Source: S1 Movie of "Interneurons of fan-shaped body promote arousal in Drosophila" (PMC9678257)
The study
The authors look for nerve-cell circuits that regulate sleep in adult Drosophila. They study interneurons of the fan-shaped body (FB), a region of the central complex, and ask how these relate to R52B10 neurons, which project from the protocerebral bridge to the ventral FB and the noduli.

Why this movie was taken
It tests for a functional connection between the two groups. A male fly brain is dissected out and kept in saline. FB interneurons express the calcium sensor GCaMP6s (grey, brighter when calcium rises); R52B10 neurons express P2X2, a cation channel opened by ATP. After 60 s of baseline, 25 mM ATP is added to the bath by pipette. Confocal, 10x objective, wide pinhole to reduce the effect of focus drift, one image per second for 180 s. Single panel; no clock, label or scale bar. The file does not say whether this is the P2X2 brain or a control; the text citing it suggests the P2X2 brain.

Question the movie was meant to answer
Does the GCaMP signal in FB interneurons change when ATP is applied, and if so how, when and where?

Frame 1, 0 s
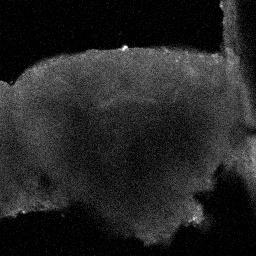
This is a living, isolated fly brain in which one set of neurons is about to be forced active while another reports its own calcium. FB interneurons spread their arbors in layers across the fan-shaped body, a midline neuropil of the central complex linked to sleep control. R52B10 neurons run from the protocerebral bridge to the ventral FB and noduli, so the two groups could meet in the FB. Flies lack P2X receptor genes of their own, so ATP should directly open only the introduced P2X2 channels: cations enter, R52B10 neurons depolarise and release transmitter. GCaMP6s sits only in the FB interneurons, so a rise there would mean they were excited, directly or through intermediate cells; inhibition would be harder to see from a low baseline.

For now the FB interneurons appear to be at rest, with little calcium-bound GCaMP. Only a faint, shallow arc, probably part of their FB arbor, stands out in the central brain, barely above the surrounding tissue. The diffuse glow of the cortex and the brighter torn edges are probably mostly autofluorescence, so they say little about activity. One frame cannot show whether the neurons fire spontaneously; the 60 s baseline will test that.

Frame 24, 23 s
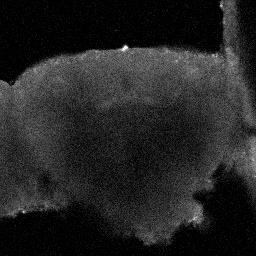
The FB interneurons stay quiet through the first 23 s: their faint arc across the central brain keeps its shape and shows no brightening beyond the flicker between frames. It looks slightly softer at the end, but that is too small to call a fall in calcium.

GCaMP6s decays slowly, so a strong, sustained burst shared by many of these cells should have stood out as a brighter arc. None appears, which suggests that little synchronised drive reaches them in the isolated brain, where sensory input has been cut away. Sparse firing, or activity in a few cells, could still be hidden, because the signal barely exceeds the tissue background and the low-magnification, wide-pinhole view blends many neurites together. The brain also holds its position and the surrounding cortex keeps its glow, so a later rise confined to the arc would be hard to blame on drift.

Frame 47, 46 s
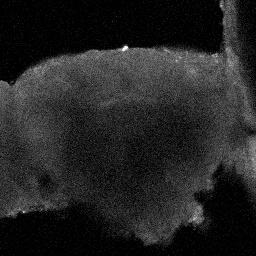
The FB interneurons remain at their resting level from 23 to 46 s, still before ATP is due. Their faint arc persists in the same place across the central brain and never brightens beyond the frame-to-frame flicker. One side of it looks a little crisper at 46 s, but that is no larger than the noise, and the slight softening noted at 23 s did not grow into a decline, so neither suggests a change in calcium.

The baseline is therefore steady for about three quarters of its planned length, with no sign of slow, shared waves of activity or of calcium creeping upward, as might be expected if the dissected neurons were failing. This makes a spontaneous rise coinciding with ATP less likely, though it says nothing yet about whether R52B10 neurons can drive these cells.

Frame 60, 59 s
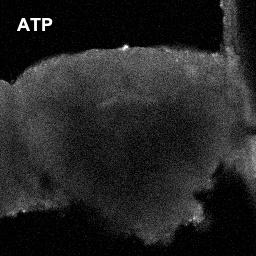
The FB interneurons complete the baseline without a calcium rise and are still at rest as ATP is first marked, at 59 s. Their faint arc stands out from the surrounding tissue as much at 59 s as at 46 s, so the resting level is now established for the whole pre-ATP period.

The lack of an immediate response does not argue against a connection. P2X2 channels open within milliseconds of binding ATP, but the ATP must first mix through the bath, pass the glial sheath and diffuse through tissue to the R52B10 neurons, where tissue enzymes may also break some of it down. Synaptic relay and the build-up of GCaMP signal add less delay, so the onset of any response will probably reflect mainly delivery. From about 52 s the brain has shifted very slightly and its whole surface has dimmed by 2-3%, perhaps as the pipette approaches. The preparation is therefore not perfectly undisturbed, and a later change must be judged against neighbouring tissue, not by the arc's brightness alone.

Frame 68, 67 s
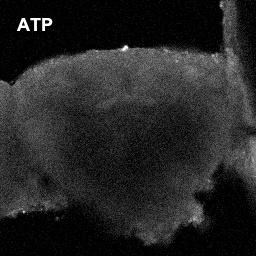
The FB interneurons show no calcium rise in the first 8 s after ATP is marked. Their arc looks a little more even from side to side at 64 to 67 s than at 59 s, but it stands out from the neighbouring tissue no more than before, so I would not call it the start of a response. The brain's edges are also moving very slightly, perhaps from the added fluid, and a small change in focus could alter the look of such a faint arc.

The silence fits ATP still on its way through the sheath and neuropil, or R52B10 neurons that are only beginning to depolarise. It fits equally well a weak, absent or inhibitory connection, or a control brain without P2X2. The surrounding tissue is 1-4% dimmer than in the early baseline until about 66 s and only regains that level at 67 s, so ATP has not yet produced a general rise in fluorescence that could pass for activation.

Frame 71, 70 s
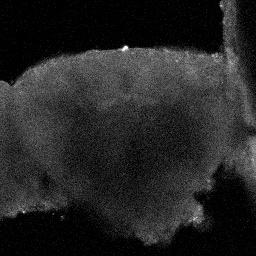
The FB interneurons show no calcium rise of their own between 67 and 70 s, but the tissue around them begins to brighten. The glow grows broadly through the dorsal brain, most in one lateral region and in the neuropil just below the arc, where it gains about a fifth by 70 s. The arc rises only in step with its surroundings, which is why it blends into them.

The faint background of the bath drops over the same seconds, so the added solution probably reaches the imaged field now, about 8-9 s after ATP was marked. The diffuse rise could be an effect of the solution on tissue light scatter or autofluorescence, a native response to ATP, or calcium in labelled neurites outside the focal plane. A single sensor cannot separate these, and a general effect of adding ATP can no longer be ignored.

The ATP label disappears at 70 s, which probably marks the end of pipetting, not the end of the stimulus: no washout is described, so ATP should keep moving inward. If delivery is this recent, 11 s of silence in the arc says little against excitation.

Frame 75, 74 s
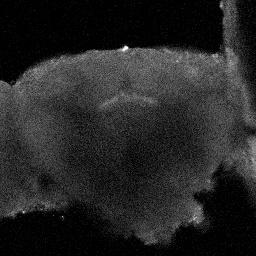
The FB interneurons now begin to take up calcium. Their arc lifts out of the brightened background from 71-72 s and gains with each frame to 74 s, some 12-13 s after ATP was marked and only 3-5 s after the solution seems to have reached the field. Both sides and the midline rise within about a second of each other, so the drive reaches the whole width of this layer, not a few cells on one side.

The likely chain is that ATP has reached the R52B10 neurons and opened P2X2, and their output, direct or relayed, depolarises the interneurons, letting calcium into their FB neurites. Release from inhibition could look the same. The R52B10 driver also labels cells in the anterior ventrolateral protocerebrum (PMC8554056), which bath ATP could activate too.

The rise is not confined to the arc. The neuropil below it and one lateral region are already 25-35% above their level before ATP and the dorsal tissue 5-15%, all having started a few seconds earlier. The arc soon outpaces the nearby tissue and stays sharply outlined, which favours a response of its own on top of a diffuse one. Fly taste neurons lacking P2X2 did not respond to ATP (PMC7237442), but that does not exclude native effects in this brain.

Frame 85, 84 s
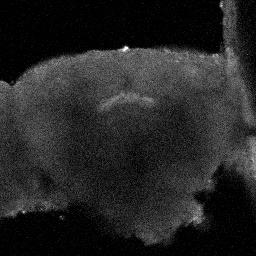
The FB interneurons hold their raised calcium and then build on it in a second step. After the fast onset their arc pauses from about 76 to 80 s, then climbs again to 84 s, about 25 s after ATP was marked. Both sides and the midline remain active together, with no wave crossing the layer and no return toward baseline, so this is a sustained response rather than a brief burst.

Continued drive is the likeliest cause: ATP probably remains around the R52B10 neurons, keeping P2X2 open and output flowing. GCaMP6s's slow decay would smooth any separate bursts into a plateau. The second climb could mean that ATP is reaching more of the R52B10 neurons or that recurrent circuits are joining in; the movie cannot say.

The diffuse glow of the surrounding tissue behaves differently: it peaks at about 74-77 s and is already easing as the arc climbs. The two signals therefore separate in time, and the arc's second rise cannot be a copy of the general brightening. Whether R52B10 neurons contact these cells directly still cannot be told: a relay could look the same.

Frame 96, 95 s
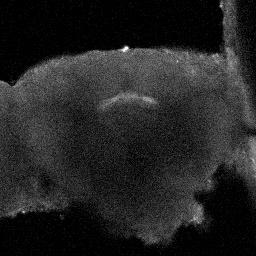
The FB interneurons reach the height of their response at about 88-91 s, some 30 s after ATP was marked, and ease only slightly by 95 s. At the top, their arc is about 60% brighter than before ATP. Most of the gain after 84 s comes before 90 s. Calcium entry and removal are then probably close to balance, with R52B10 output still arriving and P2X2 not yet desensitised enough to end it. P2X2 takes many seconds to minutes to desensitise, if it does so at all, unlike P2X1 and P2X3 (PMC11352409), which would suit a response this long.

The balance across the layer shifts: one lateral end peaks first, at about 88 s, and is already fading by 95 s, while the midline and opposite side peak near 91 s and one spot on that side becomes the most conspicuous. This could mean uneven drive or ATP delivery, but a small tilt of the brain could produce it too.

The surrounding tissue keeps falling back from its earlier diffuse rise while the arc is at its height, so the two no longer follow the same course. Fine neurites just below the arc stand out most at 84-92 s, so the response probably extends a little into the rest of the FB.

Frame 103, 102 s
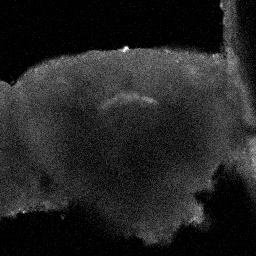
The FB interneurons have passed the top of their calcium response and are starting to recover. Their arc eases slowly from 95 s, then dims faster from about 98-100 s, and at 102 s, about 43 s after ATP was marked, it has lost roughly a third of its peak gain, though it is still clearly above rest.

Calcium removal now outpaces entry. The drive could be fading as P2X2 desensitises, tissue enzymes break down ATP or R52B10 terminals run low on transmitter; the interneurons' own adaptation could also contribute. The movie cannot separate these. Bleaching is a poor explanation, since the arc stayed nearly steady through the baseline.

The layer does not recover evenly. The lateral end that peaked first has already lost about half of its gain by 102 s, while the midline and the opposite side have only begun to fall and the opposite side stays bright. Drive may be ending earlier on one side, although a slight tilt could contribute. The diffuse glow of most of the surrounding tissue is by now close to its level before ATP, so the arc's response outlasts it.

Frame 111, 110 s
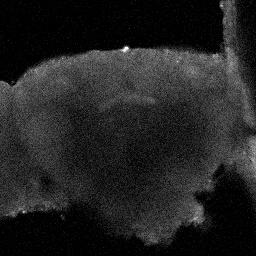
The FB interneurons are now clearly recovering, which confirms the decline seen at 102 s. Their arc dims over successive frames from 103 s, and by 110 s, about 51 s after ATP was marked, it has lost about nine tenths of its gain and looks only a little above its resting level. The fall passes across the layer: the end that peaked first is back at its resting level by 109-110 s, while the midline and the opposite side reach half of their gain 3-5 s later than it did and are still slightly raised.

A fall spread over about 10 s is slower than GCaMP6s usually needs to release calcium after brief activity, so the drive probably wanes gradually while pumps and exchangers clear calcium. The lag between sides suggests that the drive does not end everywhere at once. No washout is described, so the response appears to end while some ATP may still be in the bath, which fits P2X2 desensitisation, ATP breakdown, transmitter depletion or recruited inhibition. The surrounding tissue is near its level before ATP and the brain keeps its outline, so general bleaching or a large focus shift is unlikely.

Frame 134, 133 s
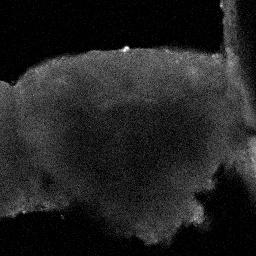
The FB interneurons finish clearing their calcium and settle at their resting level or a little below it. The remaining fall comes early: the midline and the side that recovered last are back at their starting level by about 114-116 s. The arc then shows no rebound and is almost lost in the noise at 133 s, about 74 s after ATP was marked. The response therefore lasted just over 40 s from its onset, as one rise and fall.

The recovery shows that these neurons can still pump calcium out, so the rise was not the lasting overload expected of dying cells. The drive has probably ended or become too weak to detect, although the movie cannot say whether P2X2, transmitter release or ATP supply failed first. From about 120 s the arc stands out about a fifth less than it did at the start. After-inhibition could do this, but fine detail elsewhere in the brain has lost a similar share of its contrast, so a small change in focus or position is the simpler explanation.

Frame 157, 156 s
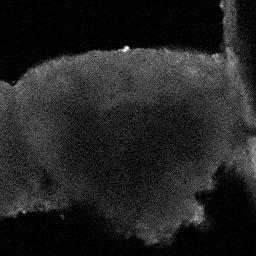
The FB interneurons stay at or near rest from 133 to 156 s, with no second calcium rise up to about 97 s after ATP was marked. Their arc remains a trace at the edge of detection, slightly easier to see at 137 s and softer again by 156 s, but these differences are no larger than the flicker between frames.

The quiet suggests that the drive has not resumed, even though no washout is described. Lasting P2X2 desensitisation, loss of ATP in the tissue or exhausted R52B10 output could each explain this; a fresh ATP pulse after washing would help separate them. There is also no sign of repeated bursts outlasting the stimulus, so the circuit does not visibly sustain its own activity.

The possible dip below the starting level does not deepen, which gives no added support to after-inhibition, though so faint a signal could hide it. The brain's position and cortical glow are nearly unchanged.

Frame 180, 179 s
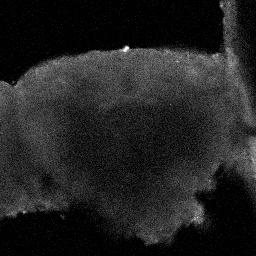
The FB interneurons end the recording at or near rest, with no second calcium rise up to about 120 s after ATP was marked. Their arc is a little easier to trace at 179 s than at 156 s, most of all near the midline, but it varies this much between neighbouring frames, so it is not renewed activity. It stays about a fifth fainter than at the start, without fading further since about 125 s. Continuing bleaching would not level off in this way, and other fine detail has also softened, so this is weak evidence for lasting inhibition.

Over the whole movie, these neurons gave one slow, reversible calcium rise across the width of their FB layer, beginning 12-13 s after ATP, highest at about 30 s and over within about a minute. That fits net excitation by R52B10 neurons, probably ended by fading drive. However, a weaker, diffuse rise in surrounding tissue began a few seconds before it, so some effect of adding ATP was not specific to this layer. The movie alone cannot show whether the link is direct, relayed or disinhibitory. Brains without P2X2 are needed to exclude native purinergic and fluid effects, and blocking spikes would help test for a relay.

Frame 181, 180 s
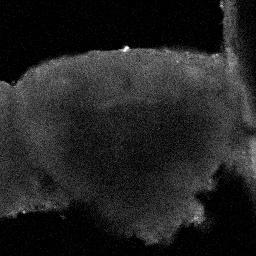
The FB interneurons do not visibly change in this last second and remain at or near rest, about 121 s after ATP was marked. Their arc is still a faint trace across the midline. It looks slightly more continuous toward one side than at 179 s, but a difference this small between two noisy frames is not a calcium event. GCaMP6s also rises and falls too slowly for one second to reveal much unless the cells were strongly driven.

That the arc can still be traced suggests that the neurites and their sensor are intact and still close to focus, so the quiet ending probably reflects low calcium more than a lost signal. Whether the cells could respond again is untested, because no second ATP pulse was given.

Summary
R52B10 neurons carry an ATP-gated channel, P2X2, while FB interneurons report their own calcium through GCaMP6s, so activating the first group tests whether it drives the second. Through the baseline (0-59 s) the interneurons rested, their FB arbor barely above tissue background. ATP was marked from 59 to 69 s. From 67-68 s the surrounding tissue began a broad, weaker rise that peaked at about 74-77 s, as the solution probably reached the field. From 71-72 s calcium rose across the visible width of the interneurons' layer, paused at 76-80 s, climbed again to a peak at about 88-91 s and fell faster from 98-100 s. One side recovered first; all of the layer was back at its starting level by 109-116 s. No second rise followed up to 180 s. The likely chain is P2X2 opening, R52B10 depolarisation and transmitter output that excites the interneurons directly, through a relay or by disinhibition. The return to rest shows that they could still clear calcium.

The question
Yes: the FB interneurons' GCaMP signal rose after ATP, reversibly. It began 12-13 s after ATP was marked, peaked about 30 s after it at some 60% above the pre-ATP brightness, and was over by 109-116 s. The rise was strongest in the arc-shaped FB arbor, on both sides and at the midline, but not confined to it: tissue just below the arc and one lateral region rose by 30-40% and dorsal tissue by 5-15%, earlier and with an earlier peak. The 0 and 59 s frames show rest, 84 s the response, and 133 and 180 s recovery. The movie answers clearly whether and when the signal changed in this brain, but only partly whether R52B10 neurons caused it. It is one brain, its genotype is not stated, no control is shown, and the R52B10 driver also labels cells in the anterior ventrolateral protocerebrum (PMC8554056). It cannot separate direct, relayed and disinhibitory links, and small focus changes limit fine comparisons of brightness.

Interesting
1. A diffuse rise in the surrounding tissue preceded the arc's response by about 3-4 s and faded while the arc was still near its peak. It may be a fluid or autofluorescence effect, a native response to ATP, or labelled neurites out of focus. I am confident that it happened, not of its cause. ATP on brains without P2X2, saline alone on P2X2 brains and a calcium-insensitive marker would separate these.

2. The response ended although no washout is described. P2X2 desensitisation, ATP breakdown, transmitter depletion or recruited inhibition could end it. P2X2 desensitises slowly, over many seconds to minutes, if at all (PMC11352409). I am confident of the decline, not its cause. GCaMP in R52B10 neurons would show whether their own activity fades first.

3. Both sides and the midline rose nearly together, but one lateral end peaked about 3 s earlier and reached half-recovery 3-5 s before the midline and opposite side. Uneven input or ATP delivery could cause this. Tilt is less likely to explain all of it, because that end did not stay the dimmer one afterwards. I am fairly sure of the lag in this brain; volume imaging of several brains would show whether it is always on the same side.

